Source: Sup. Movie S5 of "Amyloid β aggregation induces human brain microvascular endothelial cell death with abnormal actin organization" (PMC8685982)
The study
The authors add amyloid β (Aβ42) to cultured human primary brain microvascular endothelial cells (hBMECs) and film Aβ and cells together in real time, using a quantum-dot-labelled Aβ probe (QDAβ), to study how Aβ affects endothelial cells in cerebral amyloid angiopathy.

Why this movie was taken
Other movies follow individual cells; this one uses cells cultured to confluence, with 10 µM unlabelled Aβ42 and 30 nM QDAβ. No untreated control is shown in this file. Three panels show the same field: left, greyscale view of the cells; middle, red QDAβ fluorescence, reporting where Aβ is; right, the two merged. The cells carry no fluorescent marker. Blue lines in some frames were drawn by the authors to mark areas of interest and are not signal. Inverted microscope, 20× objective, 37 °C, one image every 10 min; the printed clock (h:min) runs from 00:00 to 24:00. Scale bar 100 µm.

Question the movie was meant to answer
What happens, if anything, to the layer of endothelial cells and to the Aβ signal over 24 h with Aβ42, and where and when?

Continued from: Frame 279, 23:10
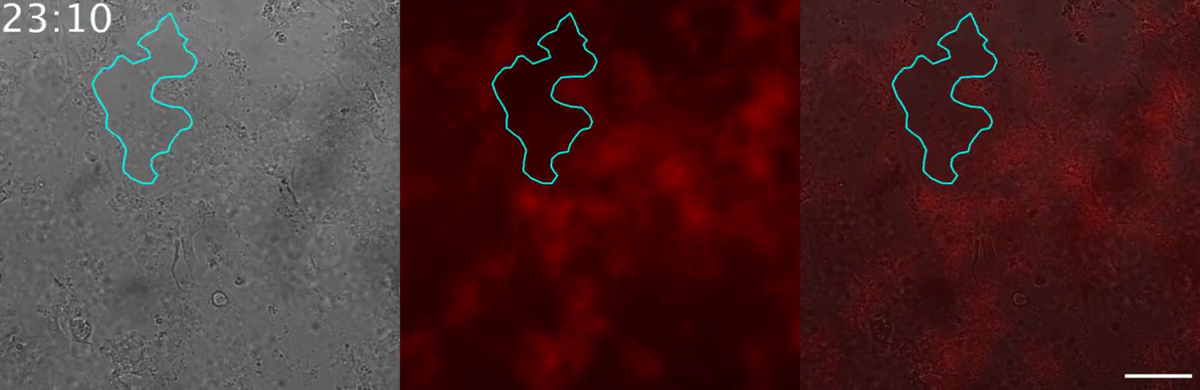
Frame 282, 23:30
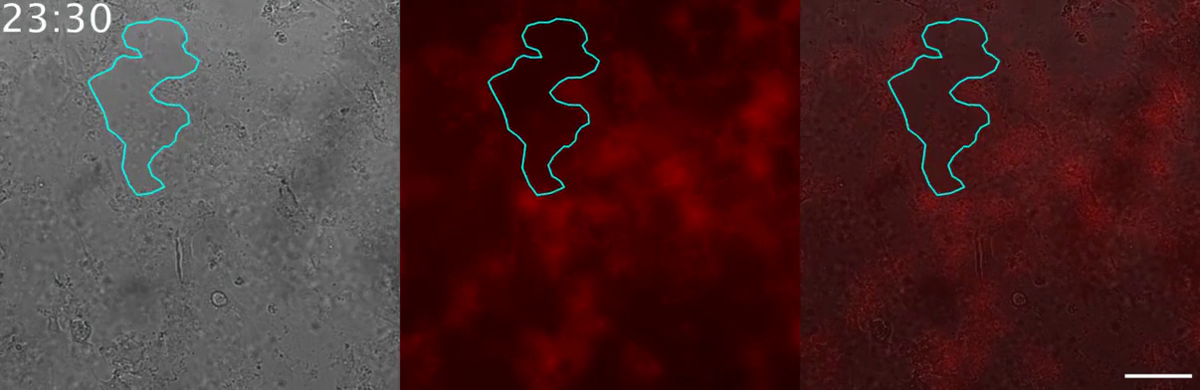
The endothelial layer still holds its wound-like opening without repairing it; the gap stays about 250 to 260 µm long, while its traced area grows by about 15 per cent. At its upper end the pointed recess becomes a broad, rounded lobe by 23:30, so thin margins there have probably drawn back. The lower tip extends about 15 µm, while the granular cell on its right bulges inward and narrows it. Granules in the blunt tongue barely move although its traced tip sharpens, so the cell body is probably anchored and only a thin fringe, or the tracing itself, has changed. This fits local exchange between protrusion and contraction, not one-way detachment.

Below the gap, the paired upright edges straighten and draw closer into a slender form about 70 µm long. The loop they bordered has probably shut, although one cell elongating under tension would look similar.

QDAβ deposits keep their positions, and twenty minutes is too short to show a change in their strength; the gap stays dim. Edge movement on this timescale therefore continues without visible new Aβ accumulation at the gap.

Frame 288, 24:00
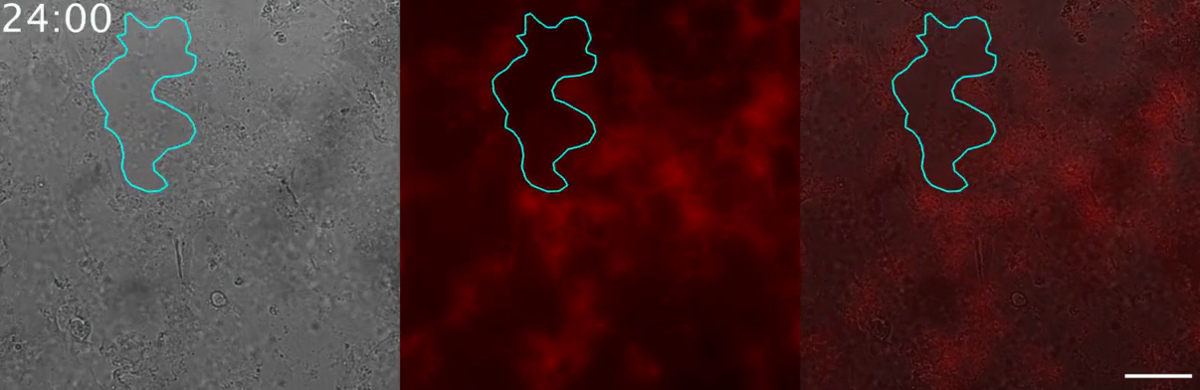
The endothelial layer ends the 24 h with its wound-like opening unsealed and at its widest: about 265 µm long and 21,600 µm², though similar values were reached and lost before. On the left, a thin cell wedge below the upper lobe reaches further into the gap at 23:40, then withdraws roughly 40 µm by 23:50. It probably failed to adhere and was pulled back by actomyosin, although so thin a margin leaves this dependent on the tracing. The upper border turns scalloped, and the recess below the tongue deepens about 10 µm, while the tongue keeps its place and the opposite margin advances slightly. Protrusion continues, but without durable closure.

QDAβ deposits hold position over granular cells and the gap stays dim. Over the preceding hours they kept brightening, so Aβ accumulation has not visibly stopped. Across the movie, deposits from about 07:00 preceded the first outlined gaps, but smaller ring-like openings had already come and gone before any deposit. Most cells stayed attached. That order fits Aβ hindering durable closure or adhesion, but with no untreated confluent layer, and gaps away from the strongest deposits, causation remains a guess.

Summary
Brain endothelial cells keep their sheet continuous by balancing adhesion and spreading against actomyosin contraction. Aβ42 starts dispersed in the medium. In the first hours margins ruffle, one cell near the upper edge repeatedly rounds and re-spreads, and ring-shaped openings or folds come and go, the largest about 60 by 70 µm at 03:00 and shut by 03:40. QDAβ background falls from the start, through bleaching, depletion of Aβ from the medium, or both. Faint patches by 05:50 become clear local deposits from about 07:00. One matches a cell's outline and moves with it by about 100 µm, so at least some Aβ is bound to or inside cells. Two smooth areas are outlined from 11:00. They shrink by 13:50, are back at 14:20, meet briefly, and join for good at 17:50 when a bridging cell probably loses its far anchorage. The opening ends about 265 µm long, with active edges. Deposits brighten to the end without a plateau. Two cells break into dark beads (15:20 and from 17:20), probably dying, but most cells appear to stay attached.

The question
The movie answers partly. Aβ goes from dispersed (00:00, 01:10) to patchy deposits over cells (08:50), which strengthen throughout (17:10, 24:00). The layer develops lasting gaps in its upper part, outlined from 11:00, separate at 17:10 and joined from 17:50 to 24:00. Deposits appear before the first outlined gaps, but lie mainly to the right of and below them, at most bordering their edges; the gaps themselves stay dim. The outlined area was already smooth before it was traced, so when it opened is uncertain. Small transient rings occur before deposits here, and in an isolated cell without Aβ42 in the same study; what differs later is that the opening persists. With one field, no untreated confluent layer, unmarked cells and borders that rest largely on the authors' tracing, the movie cannot show that Aβ caused the opening.

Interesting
1. Aβ deposits spare the opening, and one travels with its cell. Cell surfaces may capture or nucleate Aβ, or cells may take it up; fairly sure of the pattern, less of the cause, since some cell-covered areas are also dim. Fine grain in transmitted light also grows around the opening and may itself be Aβ. Test with a membrane dye, confocal sections, heparinase treatment and cell-free wells.

2. The opening neither heals nor spreads steadily. In other work, pulmonary artery endothelial sheets keep closing a scratch over 24 h, but form gaps that persist and fuse when extracellular sodium is removed (PMC8064576). Aβ may likewise impair durable adhesion more than protrusion; this is a guess. Test scratch closure with and without Aβ42, imaging paxillin and VE-cadherin, and adding a ROCK inhibitor.

3. Rings open and shut within an hour or two before deposits are visible. Endothelial cells can reseal holes through themselves with lamellipodia (PMC8185649), so Aβ might matter by blocking resealing rather than by opening the sheet. I am fairly sure of the rings, unsure whether they are holes or folds. Test by measuring ring lifetimes in untreated, monomer-, oligomer- and scrambled-peptide-treated confluent cultures, with a membrane dye.

